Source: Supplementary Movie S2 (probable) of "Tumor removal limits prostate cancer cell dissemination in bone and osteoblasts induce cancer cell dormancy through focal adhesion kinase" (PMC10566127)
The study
The authors examine spread of human prostate cancer cells in mice, grow the cells with bone-environment cells such as osteoblasts, and test drugs, including the focal adhesion kinase (FAK) inhibitor PF-562,271 (PF-271), for effects on proliferation and dormancy.

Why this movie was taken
To follow FAK in living C4-2B human prostate cancer cells overexpressing GFP-tagged mouse FAK. Green reports GFP-FAK; no separate nuclear marker is described. If this is Movie S2, cells received 1 µM PF-271; the other movies show DMSO, cells cultured alone, or co-culture with MC3T3-E1 osteoblasts or OP-9 cells. Single panel, IncuCyte S3 imaging. The printed clock runs from 0d 0h 0m to 1d 11h 0m over 22 frames; the methods state 2 h intervals for the drug experiment. No scale bar is visible.

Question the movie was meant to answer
Where is GFP-FAK within the cells, and does its distribution or the cells' appearance change over time under this condition?

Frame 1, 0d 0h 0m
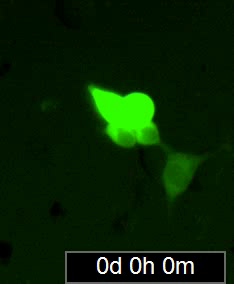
These C4-2B cells, a bone-tropic human prostate cancer line, carry extra FAK tagged with GFP. FAK normally cycles between the cytosol and integrin adhesions, where it autophosphorylates, recruits Src and promotes spreading, adhesion turnover, survival and proliferation. In other cells a fraction also enters the nucleus, and blocking the kinase can increase that pool. If this is the PF-271 movie, the inhibitor occupies FAK's ATP pocket, so the test is whether silencing the kinase moves the protein or alters the cells. GFP-FAK reports where the protein is, not whether it is active.

At the start, a tight cluster of probably four cells sits beside one separate, spread cell whose thin processes reach toward the cluster and away from it, so it is attached to the substrate. Expression differs greatly between cells. In the separate cell and the two dimmer cluster cells, GFP-FAK fills the cytoplasm around a rounder, weaker area that is probably the nucleus, suggesting a mainly cytoplasmic pool. No discrete adhesion plaques are resolved, though widefield imaging and overexpression could hide them. The two brightest cells, one tapered and one rounded, are saturated, so their nuclear share cannot be judged; the rounded one could be loosely attached or preparing to divide.

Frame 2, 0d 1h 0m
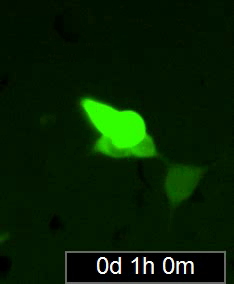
The cluster is rearranging while staying together, so its cells still have working cell-cell contacts and contractility. Relative to the fixed background marks, which show that most of the apparent drift is stage movement, the rounded bright cell has shifted about a quarter of its diameter toward the two dim cells and now overlaps them. Its smooth outline and lack of processes suggest that it sits loosely on top of its neighbours. It has not divided. The left dim cell has flattened and pushed out a pointed edge, which probably reflects new protrusion, and the tapered cell keeps its pointed end.

The separate cell holds its place and its processes. Its GFP-FAK looks more even, with the probable nucleus harder to pick out. This could be an early rise in nuclear FAK, but a small focus change would do the same, and the bright cell now hides part of the dim cells' nuclear areas. If PF-271 is present, one hour has not caused general rounding or detachment.

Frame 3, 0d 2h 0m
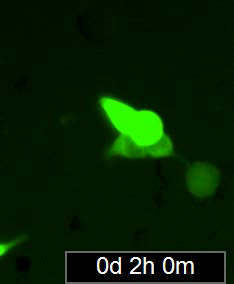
The separate cell has rounded up within an hour: it has pulled in its trailing and outer processes and become a smooth disc at the same spot, still joined to the cluster by one thin strand. Entry into mitosis fits best. In dividing cells generally, integrin adhesions are dismantled, cortical tension rounds the cell, and nuclear envelope breakdown lets cytoplasmic protein mix through it. Its GFP-FAK is now nearly uniform, with no weaker centre. The evenness noted at 1 h may therefore have been early mitosis rather than FAK import. Loss of adhesion, perhaps from FAK inhibition if PF-271 is present, could also round it; division or respreading would help decide. There is no blebbing to suggest apoptosis.

The dim cluster cells stay spread, and the left one extends its pointed edge further. Weaker, probably nuclear areas are visible in both, so they show no general shift of FAK into nuclei. The rounded bright cell still has not divided, making mitosis less likely there.

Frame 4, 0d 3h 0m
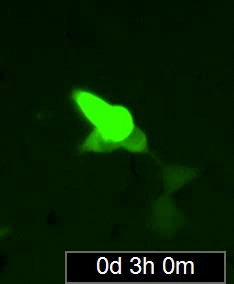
The separate cell has divided, confirming that its rounding was mitotic rather than a loss of adhesion. Within the hour it has become two GFP-FAK-positive daughters, joined at a narrow waist that is probably the late cytokinetic bridge, where the actomyosin ring has pinched the cell in two. The upper daughter is already wedge-shaped, with a pointed outer corner, and keeps the mother's strand to the cluster. In other cells such retained fibres guide respreading. The lower daughter remains broader and less defined. Both look dimmer than the mother because the protein is shared between them and, as they flatten, probably lies in a thinner layer, so this need not mean FAK loss. No nuclear area can be resolved in either.

If PF-271 is present, it has not stopped this cell from dividing, though the cell may already have been committed to mitosis before the drug acted. The right dim cluster cell clearly keeps less FAK in its probable nucleus, and the rounded bright cell remains undivided.

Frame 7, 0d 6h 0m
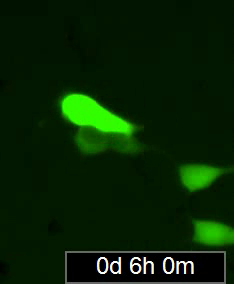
The two daughters have separated, respread and begun moving as independent cells, so cytokinesis was productive. Their bridge is no longer visible, they have moved apart and away from the cluster, and the upper one extends a long process outward, which requires new adhesion and protrusion. After first becoming dimmer and flatter, both have brightened markedly and together while the dim cluster cells have not. A global exposure change is therefore unlikely. The upper daughter alone now gives about 1.5 to 2 times the summed GFP-FAK signal of its undivided mother. Thickening only stacks the same protein, so it cannot explain that gain. Renewed transgene expression after mitosis probably does, and part of the earlier dip may be the flattened cells lying slightly out of focus. Neither shows a clear nuclear area, and the brighter centres could reflect thickness rather than nuclear FAK.

In the bright part of the cluster, the rounded end has become tapered and the tapered end rounded. Two cells may have changed shape, or this may be one cell whose body has shifted; saturation hides any border. My "loosely on top" reading now looks doubtful. The newly uncovered left dim cell, its point withdrawn, has a weaker, probably nuclear area, so its GFP-FAK remains mainly cytoplasmic.

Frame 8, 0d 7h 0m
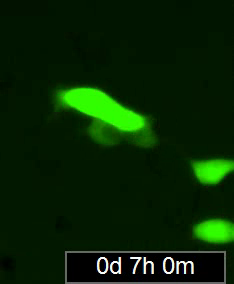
The bright cell or cell pair is spreading at its end farthest from the daughters. What was a blunt, smooth end now carries a thin, ragged fringe beyond the saturated body, probably a lamella making new substrate contacts. Its GFP-FAK is dimmer mainly because the sheet is thin, and no adhesion plaques resolve. At the other end, the tapered tip has filled out into a rounded lobe, so cell mass is being redistributed along the long axis rather than moved one way. One cell or two remains unclear.

Below it, the left dim cell shows a distinct weaker round area, probably its nucleus, so FAK there is still mainly cytoplasmic.

The daughters behave differently: the upper one keeps its pointed corner and outward process, while the lower one has lost its corners and become a smooth oval, suggesting weaker spreading. Another mitosis so soon is improbable. Both are brighter, and the upper one's summed GFP-FAK rose by at least 40% in the hour although part of it lies outside the field, so protein is probably still accumulating rather than merely stacking in a thicker cell. If PF-271 is present, it has not prevented protrusion.

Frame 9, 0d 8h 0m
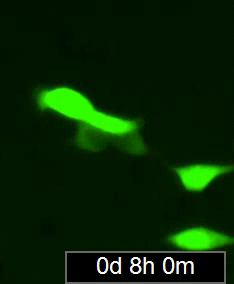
The lower daughter is spreading again. The smooth oval has become a spindle with a new pointed tip on the side facing beneath the cluster, farther out than stage drift explains. It has probably formed new integrin contacts there, so its loss of corners at 7 h was a brief pause. Its opposite taper was partly outside the field before, so that side is not clearly new growth. The dimmer tapers and bright middle fit thickness, not necessarily nuclear FAK. The upper daughter stays stretched between two processes, one pointing along a faint strand toward the cluster.

The bright body now has a notch midway, with a broad lobe and a narrower arm. The arm's tip has held its place while the broad lobe has advanced slightly. This favours two abutting cells, but a single cell stretching would look the same.

The left dim cell has become more angular and still has a weaker, probably nuclear area, so no nuclear shift of FAK is evident.

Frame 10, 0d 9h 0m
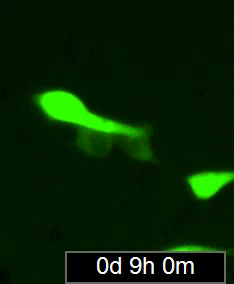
The bright body is polarizing. Measured against the background drift, its broad lobe has moved farther from the daughters, while its arm has narrowed and its tip has stayed nearly anchored. Cytoplasm is probably being carried forward with the lobe while adhesions hold the tip back, stretching a tail. The arm's end is no longer saturated, which fits a thinner layer rather than FAK loss. The arm shows no separate cell body, but a small irregularity along it could be the border of a second, stretched cell, so one cell or two remains open.

The upper daughter has drawn in its cluster-facing point and is blunter there, yet it has not let go: the strand to the cluster is unbroken and about as bright as in the preceding hours. It is probably a retained fibre or thin tether lengthening as the corner withdraws. The daughter's body has hardly moved. The lower daughter's visible edge has receded beyond drift, but most of it is hidden.

The left dim cell still has a weaker, probably nuclear area, giving no sign of nuclear FAK accumulation. If PF-271 is present, the cells can still polarize.

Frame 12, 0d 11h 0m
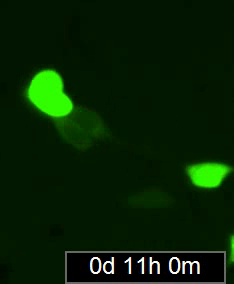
The bright cell has released its tail and recoiled. By 10 h the arm had thinned to a thread ending in a small flared foot, which supports an anchored tail under tension. By 11 h arm and foot were gone, leaving no visible fragment, and the cell was a compact, kidney-shaped body farther from the daughters. Adhesion disassembly and myosin contraction probably acted together. In other cells FAK promotes adhesion disassembly, so if PF-271 is present, it has not blocked release here. The new one-sided notch could be bending, two cells or an early furrow; saturation prevents a choice.

The right dim cell shifted against or over its neighbour in the same hour, perhaps dragged by the recoiling tail. A weaker, probably nuclear area is still visible in this pair, so no nuclear FAK shift is evident.

The upper daughter has shortened into a trapezoid with two pointed corners, probably adhesion sites. The lower one has largely left view; the bright sliver at the field edge may be part of it. A faint spindle-shaped cell has newly appeared; its origin is unclear.

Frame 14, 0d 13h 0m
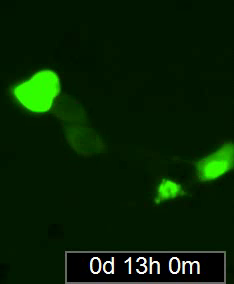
The faint spindle-shaped cell has probably contracted into a small, granular body with knobby edges and fragment-like specks, lying near the spindle's broader end. It brightened while still smooth at 12 h, and by 13 h its summed GFP-FAK had nearly doubled, so protein has not leaked out and its membrane is probably intact. Reversible blebbing or ruffling fits this, as would a floating cell settling into focus, a different cell arriving, or early apoptosis before rupture; one time point cannot separate them. Nothing here can be assigned to PF-271, even if it is present.

The upper daughter has respread, with a thin process toward the cluster. Its GFP-FAK now forms a well-bounded bright oval, at least 1.7 times brighter than the surrounding cytoplasm, the best candidate so far for nuclear enrichment. A thick central cell body could also produce it, and clipping would sharpen its edge.

The dim cells slid from overlap into an end-to-end chain; the one farther from the bright cell still has a weaker, probably nuclear area, so any FAK shift is not general. The bright cell filled its notch and pushed out a point away from them, so that notch was probably not an early furrow.

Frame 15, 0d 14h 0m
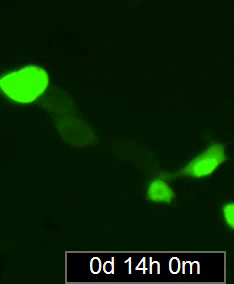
The small granular body has smoothed and is attaching. If this is the same cell, its knobby projections and nearby specks have given way within the hour to a compact, smooth cell with short corners. Dying cells usually fragment further, so the roughness was probably reversible blebbing or ruffling as the cell settled. Its GFP-FAK is slightly weaker in the centre, which fits a cytoplasmic pool around a nucleus, though this is a small feature in a compact cell. Very faint cell material, hardly visible an hour ago, now stretches between the dim chain and this cell, probably one or two low-expressing cells coming into contact or focus.

The upper daughter has thickened its thin process into a tapered arm that reaches this neighbourhood, probably a new cell-cell contact with the small cell, the faint one or both. Its bright oval persists, so nuclear enrichment remains possible, but a thick cell body still explains it equally well.

The bright cell has further filled its indentation beside the dim pair, which remain in their chain; most of their displacement is shared field drift. A bright cell now entering the field edge is probably the lower daughter.

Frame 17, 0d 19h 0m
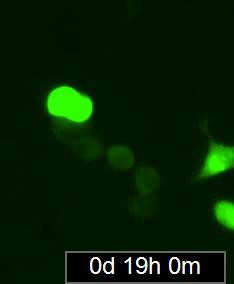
The bright body has drawn up into two plump, rounded lobes and moved back toward the dim cells by about its own length, far more than the slight background drift. A waist was already present at 15 h, when one lobe was still tapered. A single cleavage furrow would not normally persist for four hours, so two adjoining cells are now the likelier reading, though a division between 15 and 19 h remains possible.

The upper daughter has withdrawn its arm, ending that contact, and spread into a triangle with pointed adhesive corners. Its bright oval survived this reshaping, though smaller and less regular, modestly strengthening the case for nuclear GFP-FAK; a thick cell body still fits.

The small cell had lost its corners and dimmed by 15 h, when two very faint cells lay between it and the chain. Three rounded dim cells now occupy that stretch. The simplest match is the same three cells, with the faint pair rounded up and the small one dimmer, so no division is needed, but the unseen hours prevent tracing them. If PF-271 is present, loss of spreading is not universal.

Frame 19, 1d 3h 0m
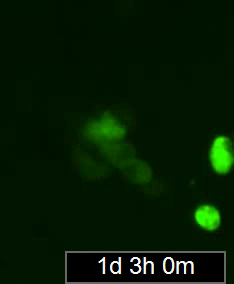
The cells are losing adhesion, and the brightest have lost most of their visible GFP-FAK. By 23 h the bilobed body had separated into two rounded cells of unequal brightness, which supports two adjoining cells over a fresh, equal division. By 1d 3h neither is recognisable. Only a dim, ragged mass lies beside the faint cells, while the daughters remain bright, so a global exposure change is unlikely. Loss within four hours probably reflects death with membrane rupture and leakage, leaving a remnant, or detachment; defocus could contribute.

The upper daughter kept its triangle, tail and bright oval through 23 h, then apparently withdrew its processes into a compact ellipse. The lower is smaller, round and mottled. Both rounding about 24 h after their birth could be mitotic entry, but the mottling also fits stress or early death. The oval is no longer distinct, so nuclear FAK remains unproven. Delayed FAK inhibition could weaken adhesion and survival if PF-271 is present, but this field alone cannot show that.

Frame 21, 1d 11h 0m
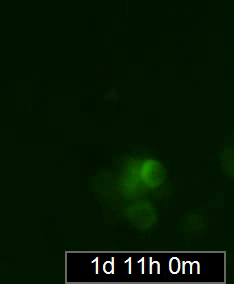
The two daughters have probably died, because they lost nearly all their visible GFP-FAK within four hours. By 1d 7h only faint, round ghosts of similar size lay near their former places, the upper with about a tenth of its earlier signal, and by 1d 11h they were dimmer still. The clump beside them lost only about a quarter, so exposure cannot explain this, and defocus alone should have spread the light into wide halos. Leakage through a ruptured membrane, as in late apoptosis or necrosis, fits best. Mitotic entry, which I considered at 1d 3h, now looks unlikely: dividing cells keep their protein, and no new pair appeared.

The remaining cells have drawn together into a clump without visible processes, suggesting weak substrate adhesion. One round cell carries GFP-FAK mainly as a crescent around a weaker area, probably its nucleus or a vacuole, so nuclear accumulation remains unproven. If PF-271 is present, delayed loss of FAK survival signalling is plausible, and in the companion movie that is probably the DMSO control some cells are still spread, with long processes, at this time. Against that, PF-271 up to 1 µM is reported not to stop prostate cancer cells growing in adherent culture (PMC4407832), and with one field per condition phototoxicity or culture stress could also have killed these cells.

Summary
FAK links integrin adhesions to spreading, turnover and survival signalling; GFP-FAK shows where the protein is, not its activity. At 0 h, C4-2B cells with very unequal GFP-FAK formed a cluster beside one spread cell. That cell rounded at 2 h and divided by 3 h. Its daughters separated, respread and brightened by 6 h. From 9 to 11 h, the brightest body, probably two adjoining cells judging by its separation by 23 h, stretched a tail, released it and recoiled, so adhesion, contractility and detachment still worked. By 14 h the upper daughter reached a small neighbour, which had been rough and granular at 13 h and then smoothed. From 19 h rounding became more common. The brightest cells were unrecognisable by 1d 3h, and both daughters had faded to ghosts by 1d 7h, probably through death and leakage. At 1d 11h a dim, rounded clump remained. The gaps of four hours after 15 h leave some identities uncertain.

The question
The movie answers partly. GFP-FAK is mainly cytoplasmic in most cells where it can be judged: a weaker, probably nuclear area appears in the separate cell at 0 h and in dim cells at 0, 3, 9 and 14 h. No adhesion plaques resolve, and saturation hides distribution in the brightest cells. One daughter's bright oval, visible at 14 h, could be nuclear enrichment or a thick cell body, so no general shift is shown. Appearance changes clearly, from spread, motile cells to a dim, rounded clump at 1d 11h. File order makes this probably the PF-271 movie, and the file before it, with the same clock, probably its DMSO control. There the bright cells' nuclei stay darker than the cytoplasm and some cells are still spread with long processes at 1d 11h, so a drug effect is plausible. But a faint control cell also broke into granules at 7 h, and one field per condition cannot establish the cause.

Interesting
First, both daughters became far brighter than their mother (0, 3 and 8 h) while the dim cluster cells faded. By 9 h the upper daughter alone gave over twice the mother's summed signal, even with clipping, so thickness cannot explain it. This could mean renewed expression or slower FAK turnover after mitosis. I am confident of the brightening, not its cause. Unsaturated imaging and a cycloheximide chase would test it.

Second, the upper daughter's bright oval lasted from 13 to 23 h despite reshaping, the reverse of the darker nuclei in the probable control. It might mark nuclear FAK: in melanoma cells PF-271 raised nuclear FAK within 6 h, and FAK inhibition led to loss of CDK4/6 and G1 arrest (PMC9163754). Confidence is low, because the oval is clipped, its rounded sister also has a bright centre at 23 h, and the dim cells do not share it. Confocal sections with a nuclear dye and fractionation, with and without PF-271, would test it.

Third, the sisters lost their signal within the same four-hour interval, about a day after birth. They may have inherited a shared vulnerability, or high GFP-FAK or light exposure may be toxic. Confidence is low from one pair. Tracking many sister and non-sister pairs with a death dye, against GFP-only and DMSO controls, would separate these.

